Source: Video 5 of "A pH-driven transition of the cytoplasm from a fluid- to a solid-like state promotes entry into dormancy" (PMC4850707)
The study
The authors change the energy supply or the internal pH of budding yeast, fission yeast and Dictyostelium, and test how this affects the physical properties of the cytoplasm and of whole cells.

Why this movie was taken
It is part of the mechanical tests on whole cells. Wild-type fission yeast (S. pombe), normally rod-shaped inside a stiff cell wall, are filmed in brightfield while enzymes digest the wall. There is no fluorescent marker. Left panel: phosphate buffer at pH 7.4; right panel: pH 5.5. Both contain 2 mM DNP, which carries protons across the membrane so that internal pH follows the buffer, plus 2% glucose as energy source and 1 M sorbitol to stabilise the cells osmotically. The caption says the enzyme mix was added after 30 min of imaging. The printed clock runs from 00:00 to 06:00, read as hours:minutes (about 1 min per frame over 361 frames); the unit is not printed. No scale bar is seen in the first and last frames.

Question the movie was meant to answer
What happens to cell shape during and after wall digestion, and does it depend on the pH?

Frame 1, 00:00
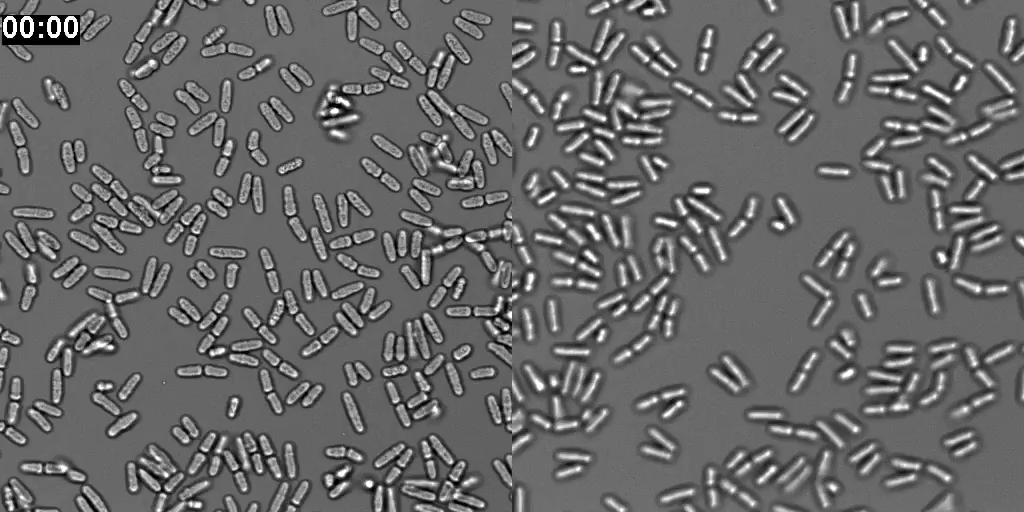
Each fission yeast cell is a pressurised cytoplasm inside a stiff wall, which in this species is built mainly of glucans and galactomannan. The wall keeps the cell a rod against turgor, which 1 M sorbitol should lower enough that cells need not burst once the wall is gone. A cell with a fluid cytoplasm has nothing else strong enough to hold a rod, so after wall digestion membrane tension and any remaining pressure should round it into a spheroplast. A cell whose interior resists flow could stay elongated. The experiment asks whether cytoplasmic pH decides between these outcomes: DNP lets protons equilibrate, holding one population near neutral and acidifying the other, beyond what proton pumping can correct.

By the caption, enzyme is still 30 minutes away, so the walls should be intact. Cells in both buffers are indeed straight rods with blunt ends, and many are paired end to end or cross-banded, as expected for a culture that was dividing by medial septation. Acidification alone has therefore not changed the rod shape. The pH 5.5 cells look brighter and smoother inside than the grainy pH 7.4 cells, but the panels appear to differ in focus, so this cannot be read as a cytoplasmic difference.

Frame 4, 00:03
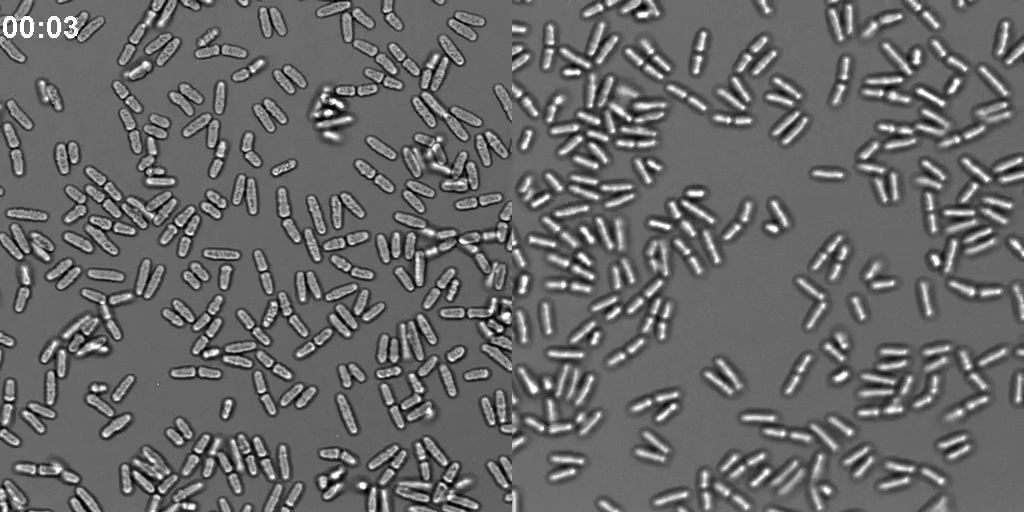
The cells hold their rod shape in both buffers, as expected while the walls are still intact and the enzyme, by the caption, is about 27 minutes away. Individual cells can be followed across these three minutes without visible rounding, swelling, shrinkage or lysis. Paired cells stay joined, and their septa or cross-bands do not visibly progress, though fission yeast grows and divides too slowly for three minutes to show whether DNP has halted growth.

The cells shift together within each panel, which is drift of the field. In the pH 5.5 panel a loose pair comes to lie beside a cluster and swings round as a unit, so some cells are not firmly stuck down; this is passive movement, since fission yeast does not swim or crawl. The interval serves as a stable baseline, but cannot reveal cytoplasmic stiffness, because an intact wall would hold a fluid or a solid-like interior in the same rod.

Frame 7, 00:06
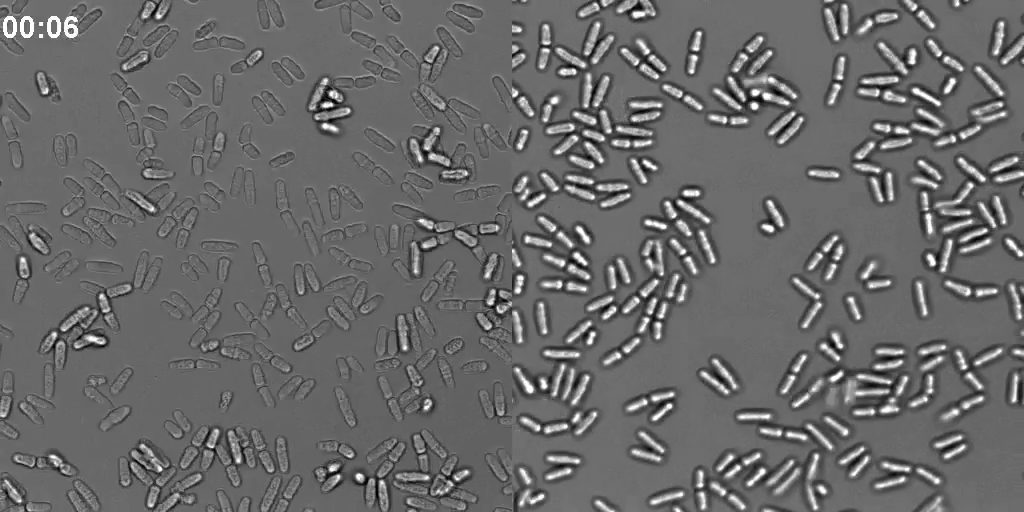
The cells remain walled rods at both pH values, with no rounding, swelling or visible bursting, as expected with the enzyme, by the caption, still about 24 minutes away. At pH 7.4 most cells abruptly turn faint between 00:04 and 00:05. Lysis could do this by releasing the dense cytoplasm, but these cells keep their outlines, septa and places, while cells stacked in clumps become sharper. That fits a focus shift to a higher plane, not a loss of contents.

The pH 5.5 cells, smooth before, show grainy interiors by 00:06 after a smaller focus change. This supports the earlier caution: their smoothness was at least partly optical, and it is no evidence of a solidified cytoplasm.

Several pH 5.5 cells, including a joined pair, leave their places between 00:05 and 00:06, and others appear beside different neighbours. Weakly attached cells were probably carried by fluid movement, so a vanished cell here need not have died.

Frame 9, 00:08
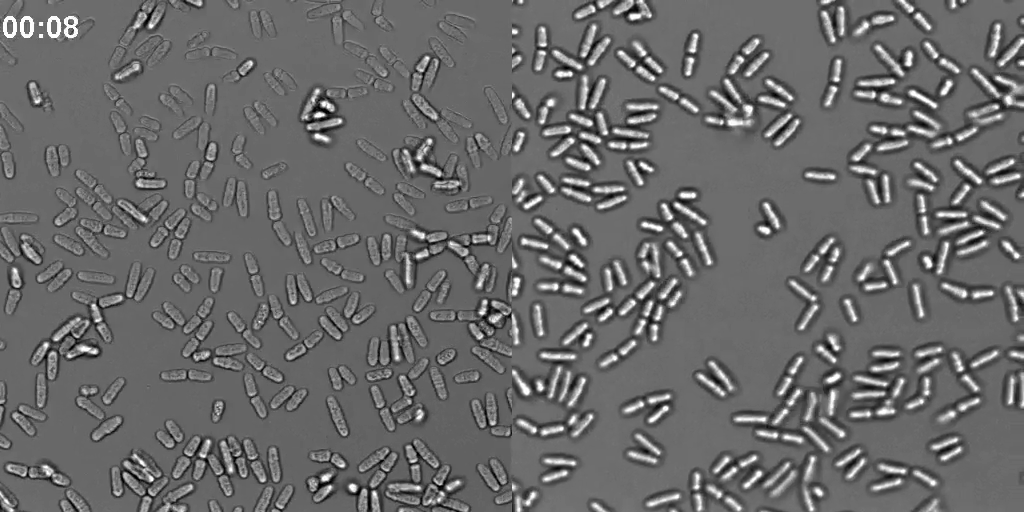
The cells in both buffers are still walled rods. None rounds, swells or bursts, as expected with the enzyme, by the caption, about 22 minutes away. The pH 7.4 cells partly regain their outlines and grainy interiors by 00:08, in the same places and with the same septa. A lysed cell could not recover its dense contents, so this strengthens the view that their earlier faintness was a focus change and that DNP at neutral pH is not killing them visibly.

Some pH 5.5 cells are still being carried about. A bent pair arrives in open space by 00:07, then shifts away from the single cell it had touched while keeping its bend, and another pair turns together beside its cluster. The bent pair is probably two daughters still hinged by wall material at a partly split septum, a common stage of fission yeast separation. With the walls intact, such movement says nothing about how stiff the acidified cytoplasm is.

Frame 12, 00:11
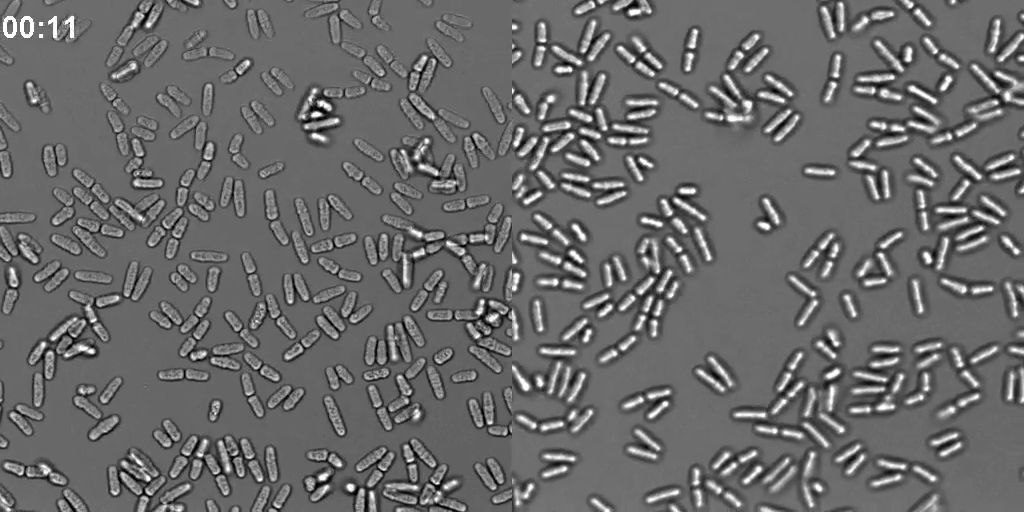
The cells in both buffers remain walled rods and do not visibly change shape, as expected with the enzyme, by the caption, still about 19 minutes away. Septa and cross-bands stay where they were, and no cell rounds, swells or bursts. Eleven minutes in DNP, at either pH, has therefore not visibly damaged these cells while their walls are intact. It is still too short to judge growth or division.

The loose pH 5.5 cells have now come to rest. The bent pair keeps both its place and its angle, and its neighbours shift only together with the whole field. Flow around them has probably died down, which fits the earlier view that they were carried passively. Their interiors again look bright and smooth after the grainy look at 00:06. A solidifying cytoplasm would not be expected to switch back and forth like this within minutes, so the texture most likely follows focus.

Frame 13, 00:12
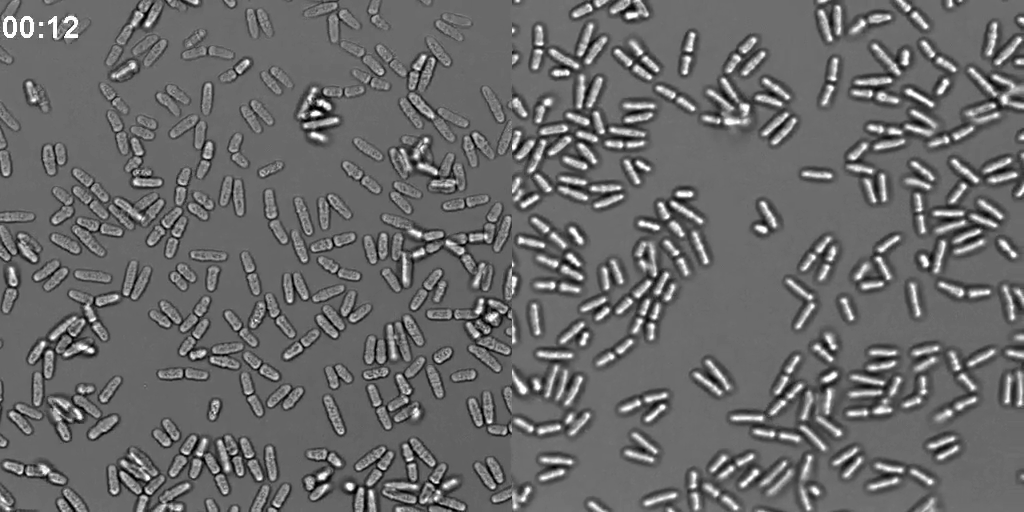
The attached cells in both buffers did not visibly change over this minute. They are still walled rods, with the enzyme, by the caption, about 18 minutes away. The pH 5.5 cells all shift slightly in the same direction while keeping their lengths, spacing and angles, including the bent pair and the loosely grouped cells beside it, so this is drift of the field and no cell is moving on its own. The attached pH 7.4 cells stay almost exactly in place, with the same septa and the same grainy interiors, while a small raft of stacked cells drifts in beside them. The liquid there is therefore moving too, and not every near-neutral cell is stuck down.

The previously mobile acidified cells remain settled, so later changes in their outline should be easier to tell apart from cells simply being carried off. The wall still sets the shape in both populations, so the steady rods do not yet reveal whether the acidified cytoplasm could hold that form by itself.

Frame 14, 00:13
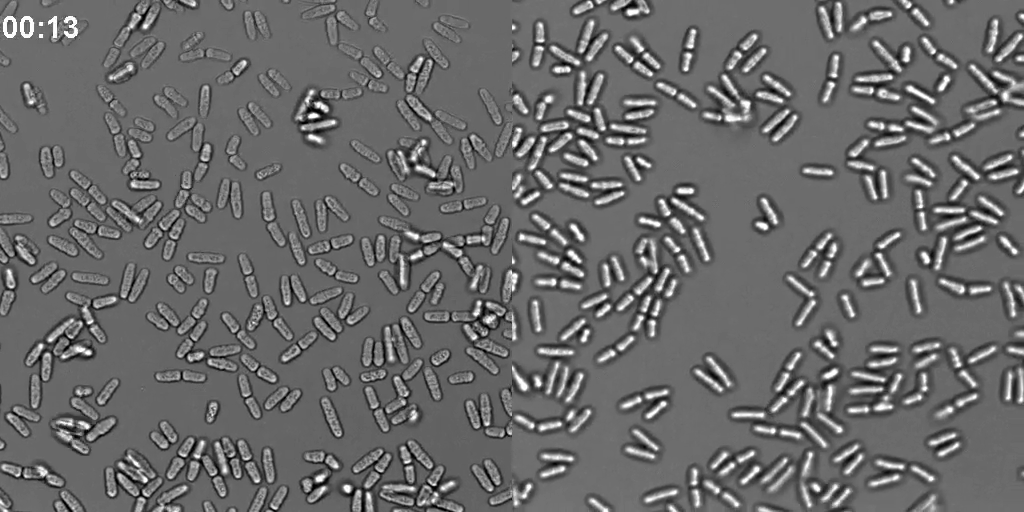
The attached cells in both buffers did not visibly change over this minute. They are still walled rods with the same septa, partners and blunt ends, as expected with the enzyme, by the caption, about 17 minutes away. Each population shifts slightly as a whole, while the acidified cells that had been carried about earlier keep their arrangement, so they remain settled. At pH 7.4 the raft of loose stacked cells slides on past attached rods, which keep their places and outlines.

The pH 5.5 cells look slightly grainier inside, but their lengths and widths do not measurably change. This again fits a small focus change, and gives no sign of cytoplasm reorganising or cells losing volume.

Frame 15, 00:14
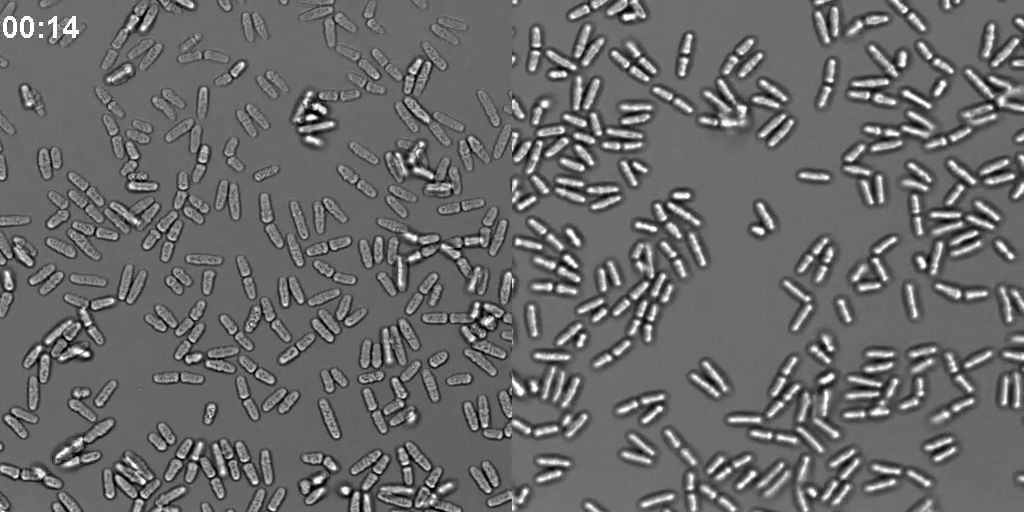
The cells in both buffers keep their rod shape, with the enzyme, by the caption, still about 16 minutes away. Most acidified cells shift together while keeping their lengths, septa, blunt ends and contacts. The bent pair again holds its angle, so this is drift of the field. At pH 7.4 the attached cells stay grainy and barely move.

A few cells are being carried by the fluid: a joined pair appears in a previously open gap at pH 5.5, and the stacked raft at pH 7.4 drifts further past the rods it had reached. These are weakly attached cells, so "remain settled" holds for the bent pair and its neighbours but not for every acidified cell. Because these movements leave the cell outlines unchanged, they say nothing about the cytoplasm. With the walls presumably intact, neither buffer has produced visible rounding, swelling or lysis.

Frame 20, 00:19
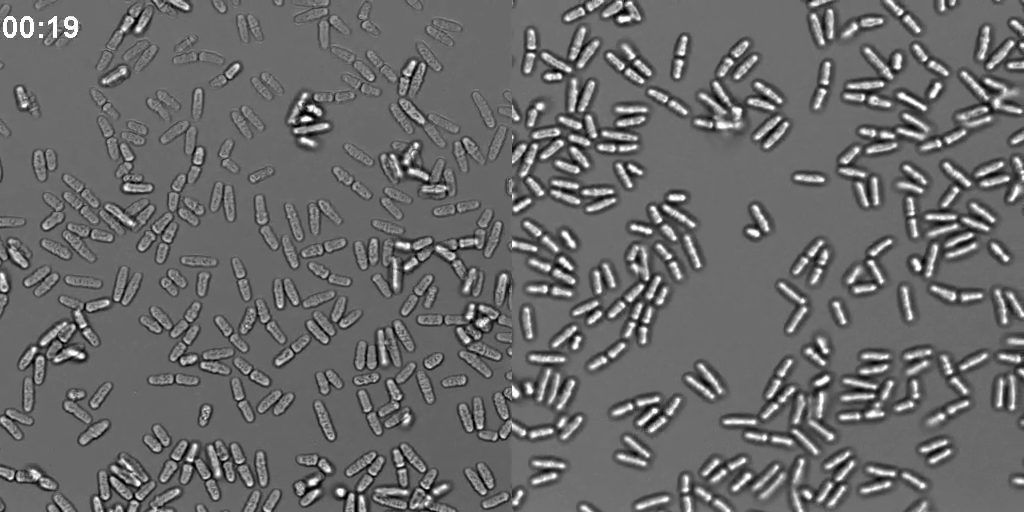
The cells in both buffers are still walled rods, with the enzyme, by the caption, about 11 minutes away. After 19 minutes in DNP neither population visibly rounds, swells or bursts, and the same septa and blunt ends can be followed throughout. Acidified cells that shift together keep their lengths and contacts, and the bent pair keeps its angle.

A loosely attached pH 5.5 pair moves between 00:15 and 00:17, coming to lie beside a nearby cluster and staying there. Its daughters travel as a unit, so they are probably still linked at the septum and carried by fluid. At pH 7.4 the drifting raft of stacked cells has passed by about 00:16, and the attached rods it slid past are unchanged, so nothing there suggests lysis.

Growth cannot be detected, but a few minutes of normal fission yeast elongation would be close to the resolution here, so this does not show arrest.

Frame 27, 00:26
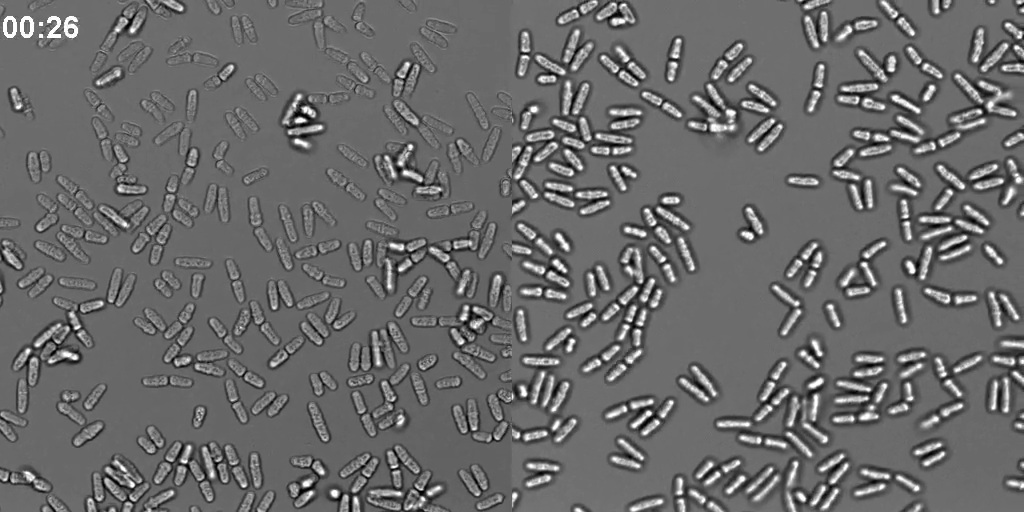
The cells in both buffers are still walled rods, with the enzyme, by the caption, about four minutes away. After 26 minutes in DNP neither population visibly rounds, swells or bursts. The same septa and blunt ends persist, and the acidified bent pair keeps its angle and arm lengths. Any shape change after digestion begins can therefore be compared with a steady baseline at both pH values, although stable rods still cannot separate a stiff cytoplasm from a stiff wall.

The pH 5.5 cells gradually look grainier from about 00:22, most of them together and without changing outline. This fits slow focus drift better than reorganising cytoplasm. In a triangular group of acidified cells, one member that looked blurred and partly overlapping reads as a separate, shorter rod from 00:22. It probably tilted or settled passively, because nothing suggests that it shrank or lysed.

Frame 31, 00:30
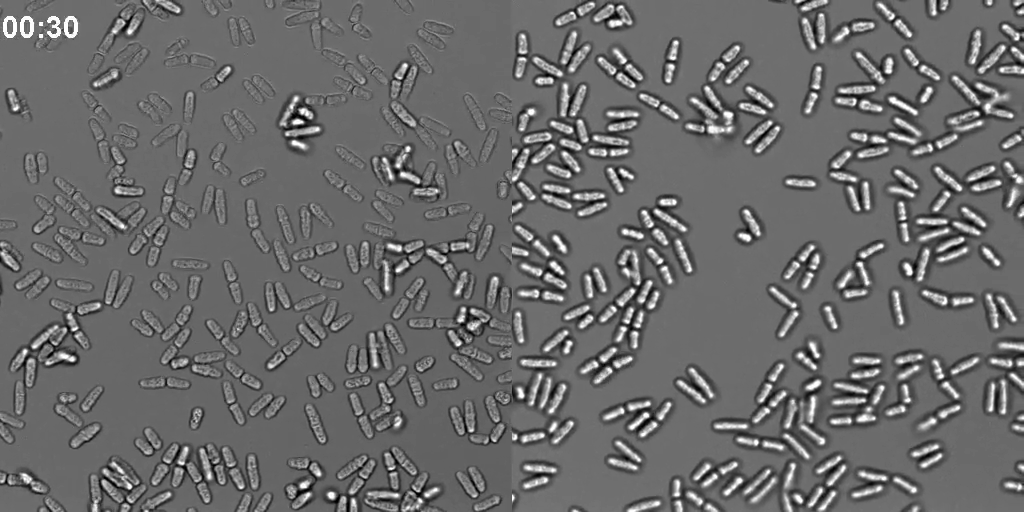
The cells at both pH values reach the stated time of enzyme addition as walled rods. They did not visibly change over these four minutes: the same septa, blunt ends and contacts persist, the acidified bent pair keeps its angle, and small shifts are shared across each field. Half an hour in DNP has therefore caused no visible rounding, swelling or bursting while the walls are presumably intact.

No jolt or rearrangement marks the arrival of enzyme by 00:30, so the frames do not confirm the exact moment. Even if it has just been added, unchanged rods are expected, because the enzymes must cut many glucan links before the wall stops bearing load.

From here the two populations may not lose their walls at the same rate, since wall-digesting enzymes generally work differently at different pH. A cell that stays rod-shaped could have either a stiff cytoplasm or an incompletely digested wall, and signs of wall loss will be needed to tell which.

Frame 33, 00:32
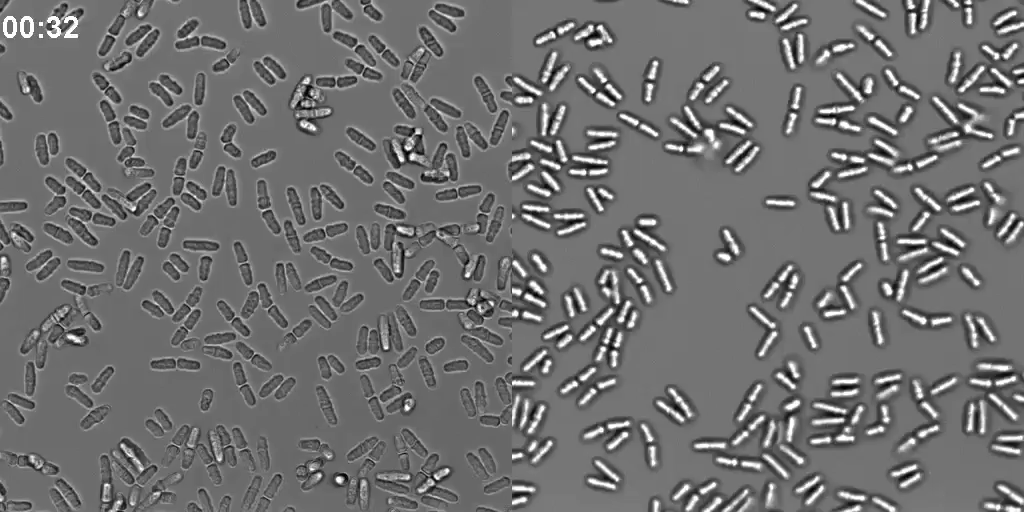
The cells in both buffers are still walled rods, but both populations have probably just received the wall-digesting enzyme. No image exists for 00:31, when the frame is blank except for the clock, so recording seems to have been interrupted there. When it resumes at 00:32, each population has shifted as a whole, in a different direction at each pH and further than in any preceding minute, and the focus has changed in both. That is what stopping to add liquid to the two samples would do, and it fits the caption's 30 minutes, although the enzyme itself cannot be seen.

The cells were not damaged by the disturbance. The acidified bent pair keeps its angle, and septa, pairings and blunt ends persist at both pH values, so most cells are attached well enough to follow through digestion. The pH 7.4 cells turn dark with bright rims while the acidified cells turn smooth and bright. Because this happens across each field at once and outlines persist, refocusing explains it better than altered cytoplasm.

No cell visibly rounds or bursts. Within two minutes the enzymes have probably cut too little glucan to relieve the wall of its load, so cytoplasmic stiffness remains untested.

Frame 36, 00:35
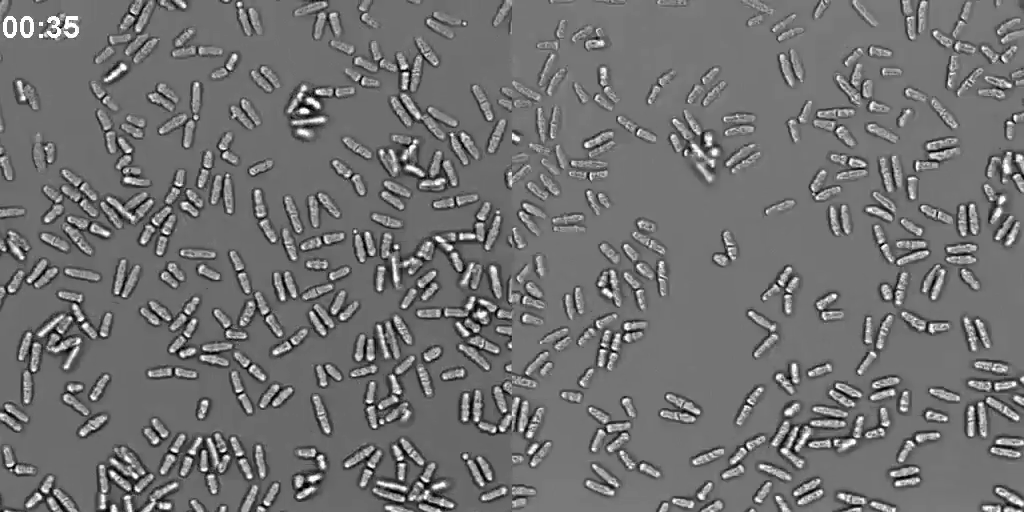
The near-neutral cells give the first sign that enzyme is opening their walls: at 00:35 a few rods at pH 7.4 carry a small round knob at one tip that was not there a minute before. Cytoplasm is probably being pushed out through a local gap, so it can flow and some pressure remains, while the rest of the wall still holds the rod. No acidified rod clearly shows such a knob yet.

Many acidified cells are instead being reoriented, and some daughter pairs bend at the division site. Two pairs that lay almost straight at 00:32 kink between 00:32 and 00:33, one to nearly a right angle, while each daughter stays a straight rod, so the flexible part is the junction. The enzymes may be attacking exposed septal glucan, much as fission yeast's own glucanases do in normal separation, but liquid motion could also swing open partly split septa, and some cells are plainly carried off. At pH 7.4 most pairs stay aligned, but these attached more firmly before enzyme.

The grainy texture appears panel-wide within one minute, at 00:34 for pH 7.4 and 00:35 for pH 5.5, consistent with refocusing. No cell has visibly rounded or burst.

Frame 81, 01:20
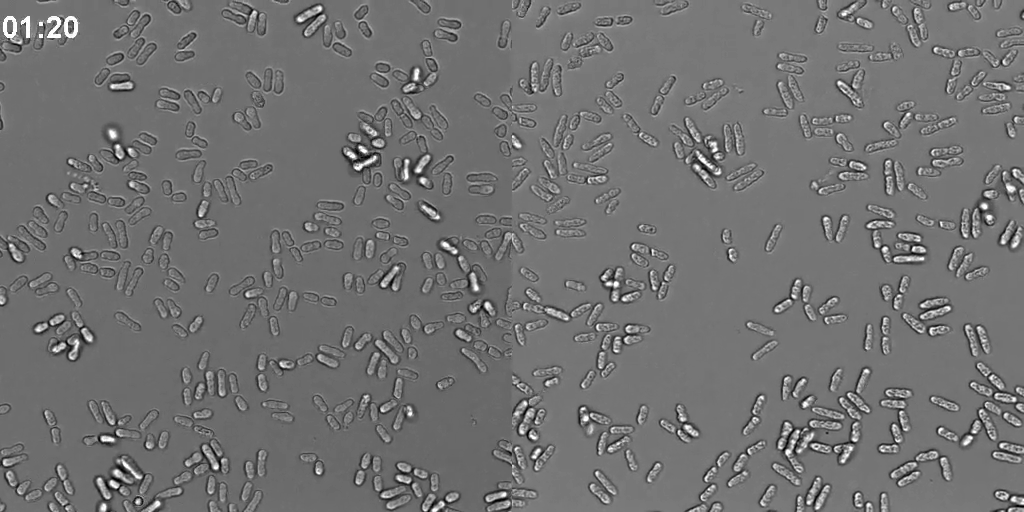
Near-neutral cells begin to squeeze out of their walls within minutes of the enzyme, while acidified cells do not. Between 00:36 and 00:38 many pH 7.4 rods carry a round knob at a tip: a count of small round bodies climbs from about 10 at 00:35 to about 65, against a dozen or fewer at pH 5.5. In this study's companion movie of energy-depleted cells, similar knobs come just before a rod slips out of its wall, so these are probably protoplasts pushing through a tip gap. The knobs then merge into the cell as pear and dumbbell shapes form, and many joined daughters come apart by 00:50. Cells are now short rods and ovals, with median length-to-width ratio down from about 2.7 to 2.3, partly because pairs split. Few are spherical, so remaining wall probably still restrains them.

At pH 5.5 one rod turns into a faint ghost between 00:35 and 00:36 beside an unchanged neighbour, a probable lysis. Flat ends taper, several outlines become knobbly, and daughters separate, including the bent pair. Enzyme is therefore probably breaching walls here too, yet the cells neither bleb widely nor round. That favours an interior that resists flow, although how much wall remains is unknown.

Attached pH 7.4 cells turn faint through focus, which is not lysis.

